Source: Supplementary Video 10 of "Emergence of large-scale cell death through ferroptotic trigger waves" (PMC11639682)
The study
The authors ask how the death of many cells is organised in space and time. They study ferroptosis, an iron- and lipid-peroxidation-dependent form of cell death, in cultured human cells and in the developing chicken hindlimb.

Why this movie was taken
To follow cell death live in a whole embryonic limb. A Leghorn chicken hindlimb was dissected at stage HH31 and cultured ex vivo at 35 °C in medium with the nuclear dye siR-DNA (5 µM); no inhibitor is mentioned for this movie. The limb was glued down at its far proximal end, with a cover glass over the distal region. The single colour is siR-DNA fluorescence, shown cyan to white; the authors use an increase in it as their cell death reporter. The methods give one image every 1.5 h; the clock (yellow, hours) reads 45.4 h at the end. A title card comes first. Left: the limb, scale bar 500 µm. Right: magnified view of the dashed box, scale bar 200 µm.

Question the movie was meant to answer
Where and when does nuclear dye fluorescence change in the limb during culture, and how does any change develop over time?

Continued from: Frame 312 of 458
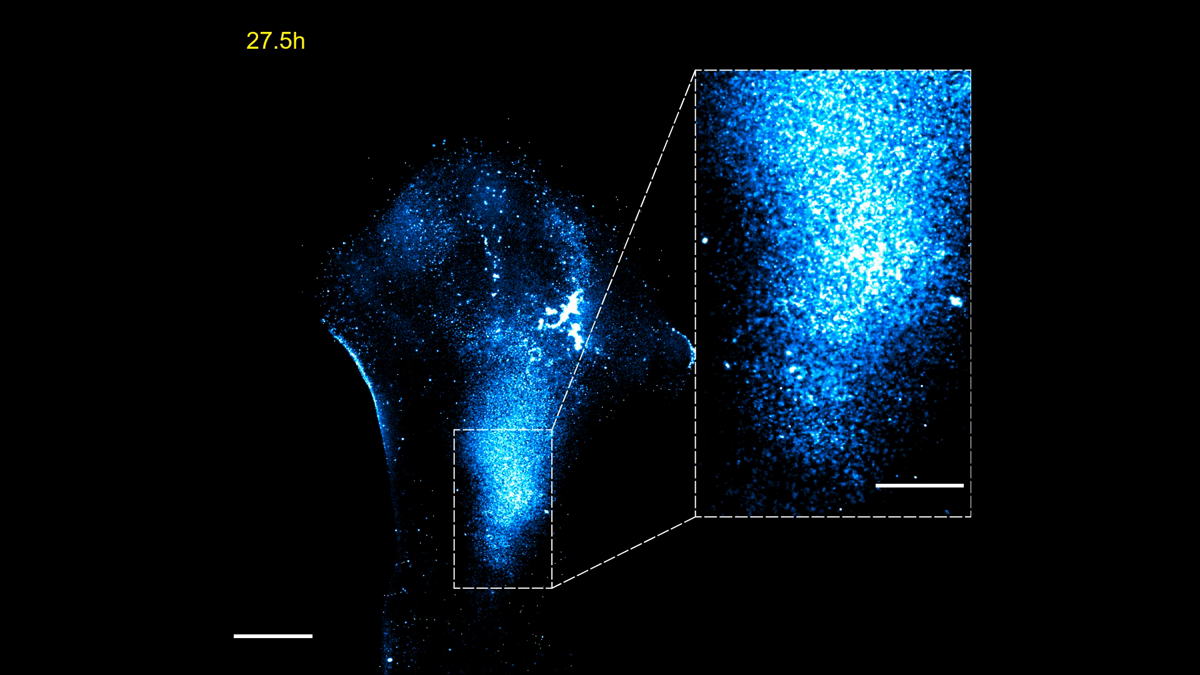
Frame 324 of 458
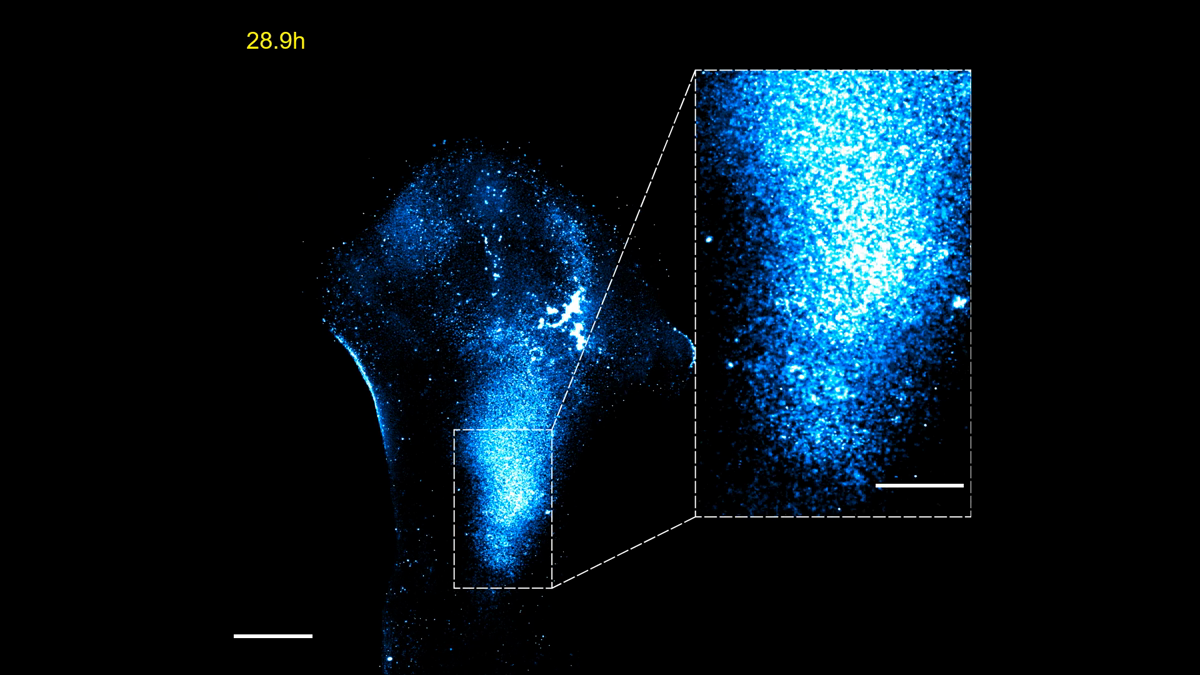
Cell death in the axial strip now spreads sideways more than proximally. By 28.9 h siR-DNA-positive nuclei crowd and brighten around the persistent bright cells, which they increasingly mask, and fill dark tissue on both sides, widening the strip by several tens of micrometres. The faint tip gains little clear ground. The persistent cells and the isolated bright spots on the flanks shift together by only about 10 µm sideways, so new nuclei must be taking up dye.

The strip therefore begins to merge with the tongue, whose core also brightens. This weakens my earlier suggestion that its narrowness marks one susceptible tissue; it may instead be where death starts first, with neighbours following after a delay. Peroxidation passing sideways between cells could do this, but so could graded oxygen or nutrient shortage, or deeper dying cells adding their signal.

The bright flank spot and the foot-plate clump still recruit no obvious neighbours, so dying cells alone seem insufficient to start spread.

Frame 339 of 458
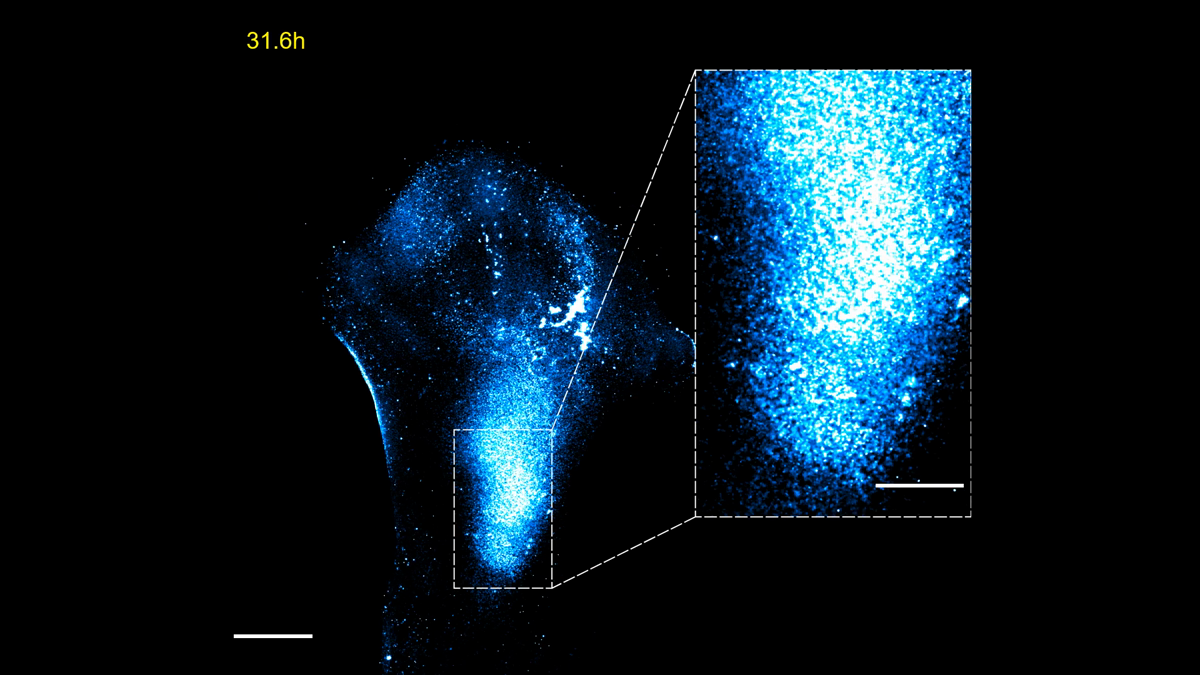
Cell death now consolidates the axial strip into the main tongue, leaving one continuous, round-ended column of siR-DNA-positive cells. At the level of the persistent bright cells and proximal to them, nuclei crowd and brighten at 30.2 h and again by 31.6 h, so the brightest labelling reaches some 200 µm further proximally. The column's own proximal edge, however, gains only about 30-50 µm in 2.7 h, roughly 0.2-0.3 µm per minute, against more than 1 µm per minute up to 26 h. Near that end the column also widens by about 80 µm. Flank landmarks shift only about 10 µm, mostly sideways, so cells are brightening where they stand.

The loss of the step between tongue and strip further suggests one population dying in sequence, with the axial cells first, rather than two separate tissues. Peroxidation passing from cell to cell remains plausible, as does staggered failure in a poorly supplied core. The slower, sharper proximal end may mean death is meeting more resistant cells.

A small group on one flank also brightens, too close to the column to count as an independent start. The foot-plate clump stays confined.

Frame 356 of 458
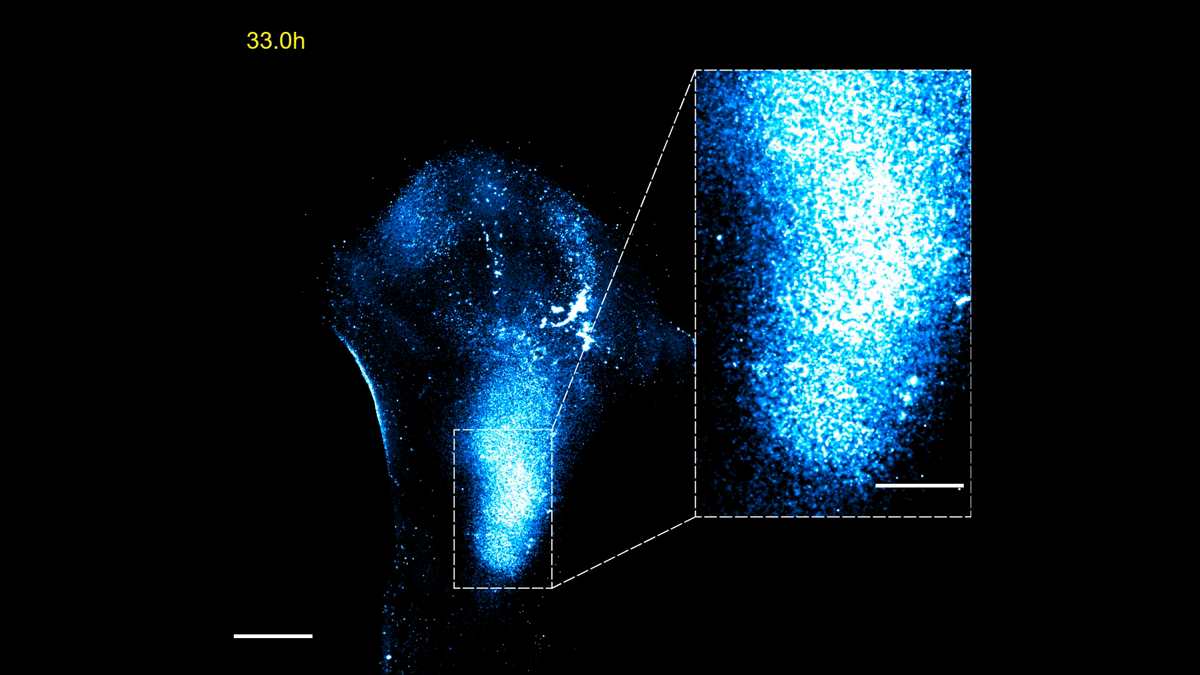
Cells already recruited to the shank column progress further toward death, while few new ones join ahead of it. At the rounded proximal end, siR-DNA labelling intensifies between 31.6 and 33.0 h and the persistent bright cells are now almost lost among equally bright neighbours, yet the dense edge gains at most about 20 µm and the faint fringe beyond it barely changes. Flank landmarks shift less than 10 µm, so this is brightening in place; the saturated core cannot show whether its cells are still changing.

This fits the earlier pattern of recruitment followed by hours of membrane failure and dye uptake, probably at several depths. The edge advanced at more than 1 µm per minute until about 26 h and has been slow since about 29 h, so either peroxidation spread is failing or death has reached more resistant or better supplied tissue. With the fringe also stalled, simple catching up by the dense edge explains only part of its sharpening.

Recruitment has not stopped everywhere: at the level just distal to the box, faint labelling widens by about 20 µm on each flank. The foot-plate clump again recruits no obvious neighbours.

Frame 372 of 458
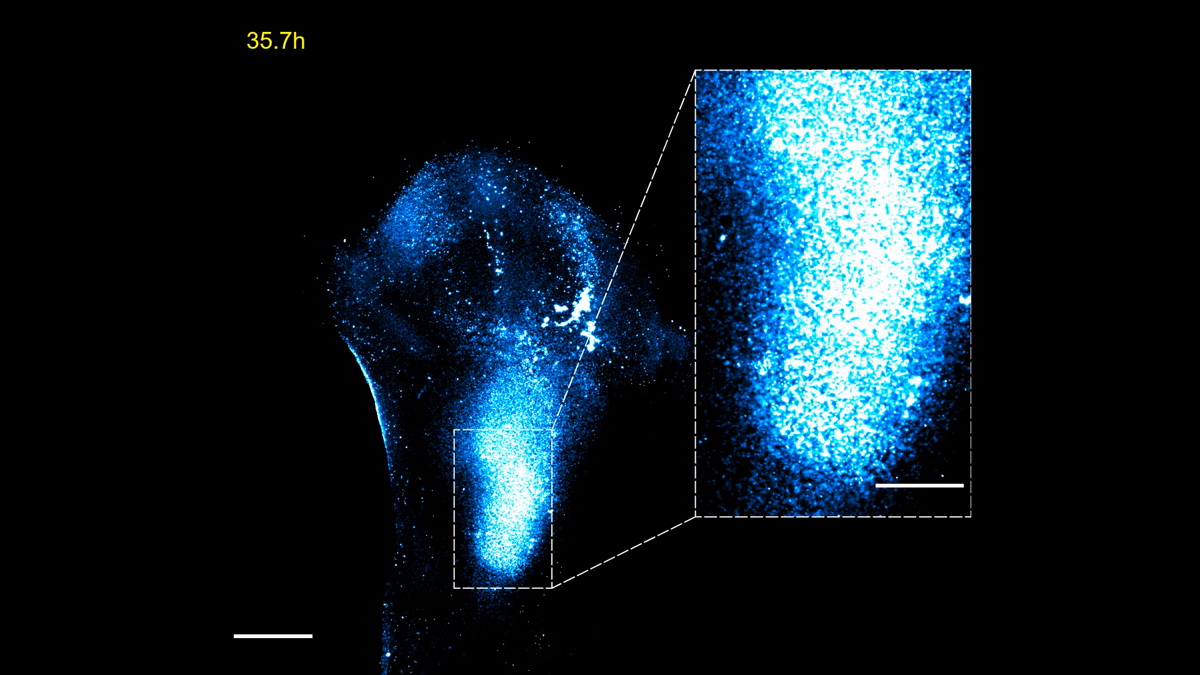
The shank column keeps maturing in place while its proximal spread stays nearly arrested. siR-DNA labelling intensifies at 34.4 h and again by 35.7 h, so the strongly labelled core now reaches well into the rounded proximal end, where separate nuclei were still resolvable. Yet that end advances only about 20-30 µm in 2.7 h, and the faint fringe beyond it hardly thickens.

The stall has lasted about 4 h since 31.6 h, after hours of advance at over 1 µm per minute, so a brief pause is less likely. Peroxidation could be reaching cells with stronger GPX4 or glutathione defence, or less oxidisable lipid, which would stop even a self-sustaining wave. Better-supplied tissue, if culture stress is the cause, would look the same. Continued brightening behind a stalled edge probably reflects late membrane failure or slow dye entry into deeper dead cells.

Sideways, recruitment continues slowly. On the flank facing away from the presumed first digit, near the column's distal part, faint labelling moves outward by about 40 µm while landmarks drift the other way, so new cells there are taking up dye. In the foot plate, the patch on that same side also keeps brightening.

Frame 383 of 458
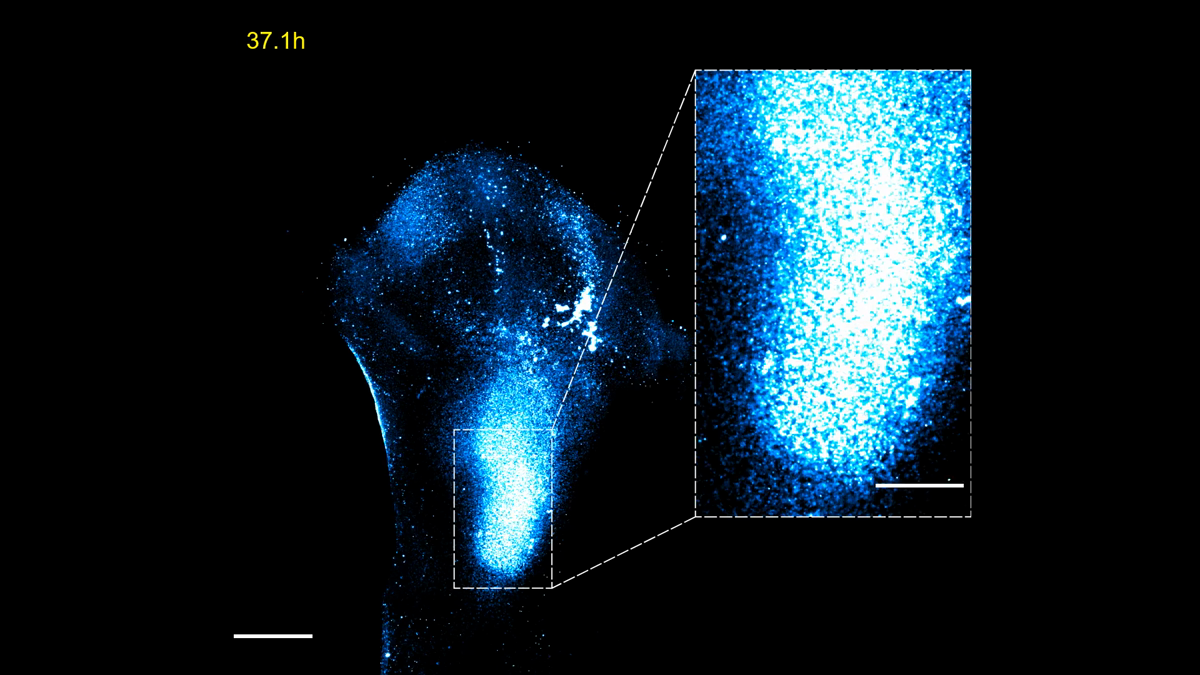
Cells already in the shank column continue their late changes, while recruitment ahead of them remains nearly arrested. By 37.1 h siR-DNA has intensified in the column's proximal third, where the saturated core closes over nuclei that were separate at 35.7 h. The rounded end, however, gains no more than about 10 µm, and the faint fringe beyond it is essentially unchanged. Flank landmarks stay within a few micrometres, so tissue movement is not hiding an advance.

The stall has now lasted about 5.5 h, long enough that a front moving at the earlier rate of 1 µm per minute would have crossed some 300 µm. That favours a real limit to spread, probably set by more resistant or better supplied cells, although a slower restart remains possible. The limit is not complete: near the column's distal part, faint labelling creeps about 20 µm further out on the flank facing away from the presumed first digit, roughly 0.2 µm per minute. The foot-plate clump and the isolated flank spot still recruit no obvious neighbours.

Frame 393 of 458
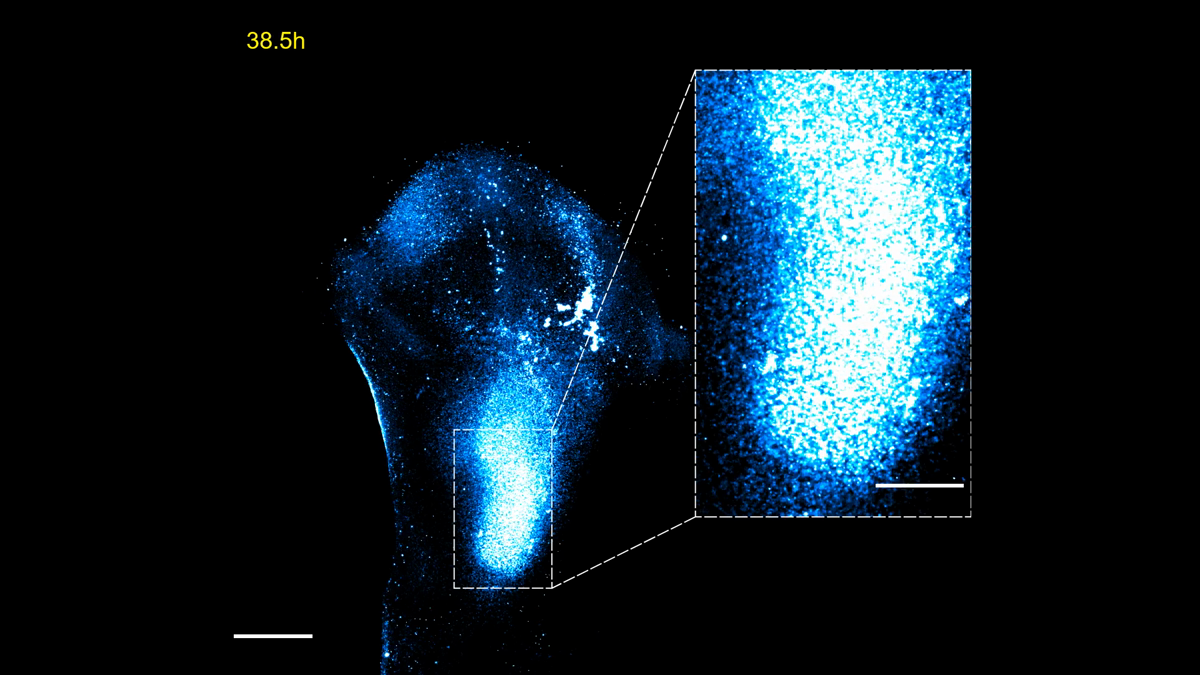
The shank column's core is now close to a steady state: its cells have largely finished brightening and almost none join at its proximal end. By 38.5 h siR-DNA rises only slightly in the proximal third, where nuclei outside the saturated core could still show an increase. The rounded end gains no measurable ground, and flank landmarks shift only about 5 µm, mostly sideways. The late dye uptake seen through 37.1 h is therefore probably nearing completion there, although saturation still hides any change deeper in the core.

The stall has lasted nearly 7 h, which strengthens the case for a real limit. The proximal fringe also stays faint, whereas earlier fringes crowded and brightened within a few hours. Faint labelling therefore does not always lead to death: these may be living cells loaded with dye, or stressed cells whose antioxidant defences or better supply keep them alive.

Elsewhere the limb is still changing. Faint labelling moves another 20 µm out along the flank near the column's distal part, and the foot-plate patch on that side goes on brightening. The foot-plate clump remains confined.

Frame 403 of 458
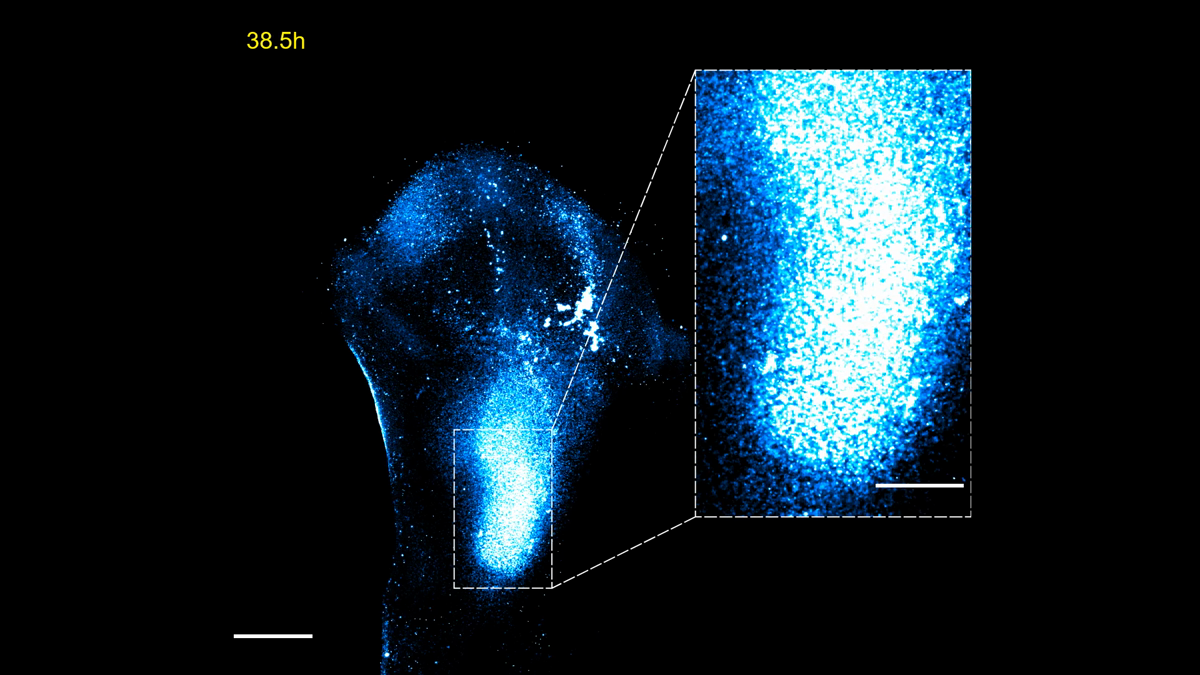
The limb has not been sampled again: the clock still reads 38.5 h, and the shank column, its faint proximal fringe and the foot-plate clump are all identical to the last note. This is the same time point shown for longer, so it adds no evidence of stability. The stall in recruitment still stands at nearly 7 h, and whether cells beyond the rounded end are resistant, better supplied or simply delayed remains open until the next image.

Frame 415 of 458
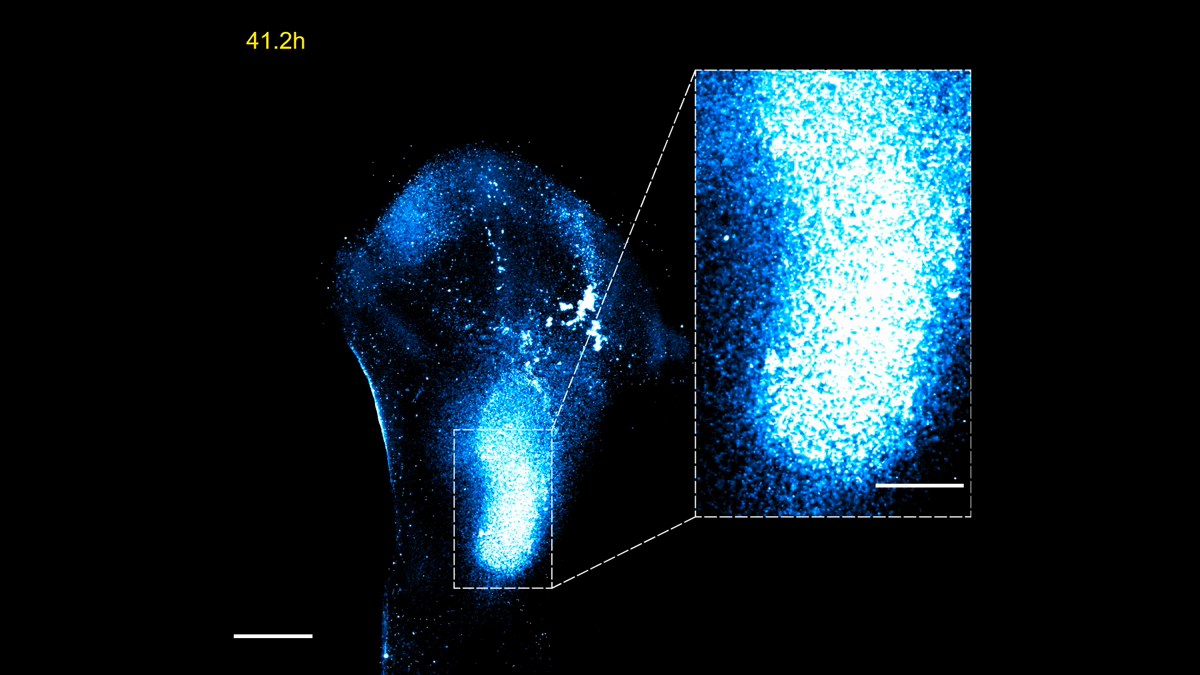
Labelled cells at the distal end of the shank column, toward the foot plate, now begin to lose signal instead of gaining it. Between 38.5 and 41.2 h siR-DNA falls slightly there and becomes more even, and the strongly labelled edge draws back by some 20-25 µm. A rounded distal outline emerges, with a thin thread of bright nuclei or debris along one side. Dead cells there may be losing DNA or dye while a more persistent rim stays labelled; a small focus change could add to this contrast.

Proximally, the rounded end gains under 10 µm, so that stall now spans about 9.5 h. Faint labelling still creeps outward by about 30 µm on the distal flank facing away from the presumed first digit, so slow sideways recruitment continues. A column rounded at both ends suggests a bounded compartment, perhaps a muscle mass or the cartilage rod of the shank, whose cells are more prone to lipid peroxidation than the tissue around it, although a poorly supplied core would also be bounded. The foot-plate clump still recruits no neighbours.

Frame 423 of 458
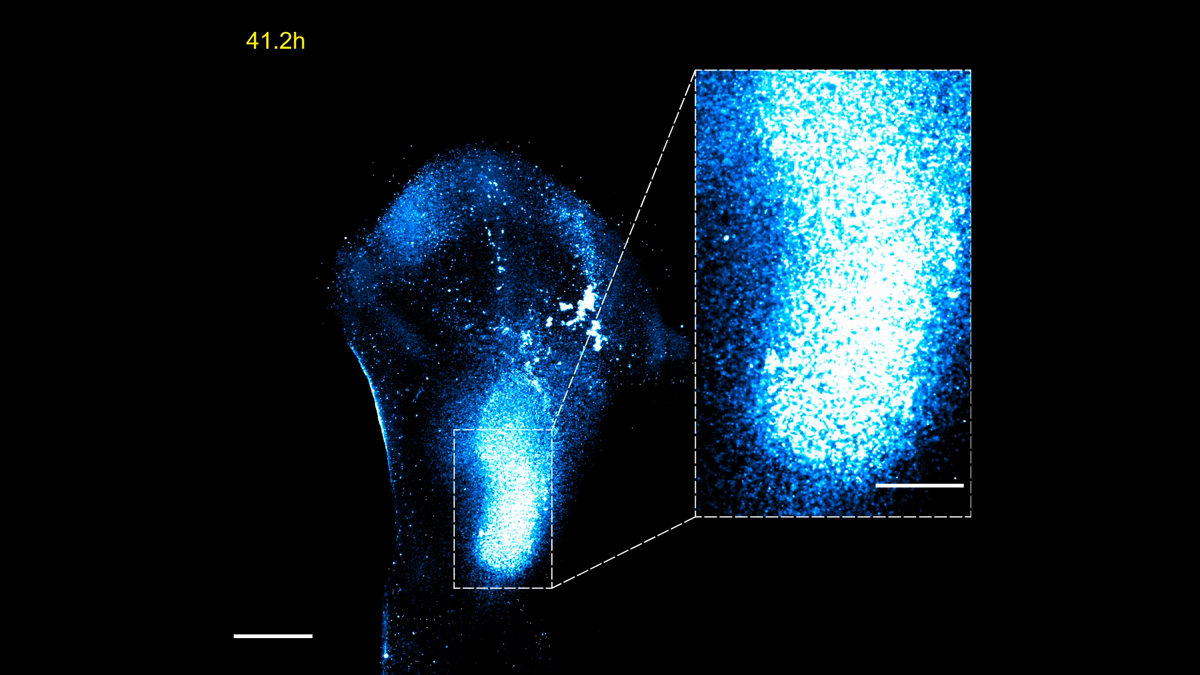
The limb has not been sampled again: the clock still reads 41.2 h, and the shank column, its rounded ends, the faint proximal fringe and the foot-plate clump are unchanged from the last note. This is the same time point held longer, so it says nothing new about whether cells are resisting death or simply dying later, and the proximal stall still stands at about 9.5 h. The sharper distal outline of the column likewise still needs the next image to show whether those cells keep dimming, as loss of DNA or dye from dead cells would predict, or whether a small focus change produced the contrast.

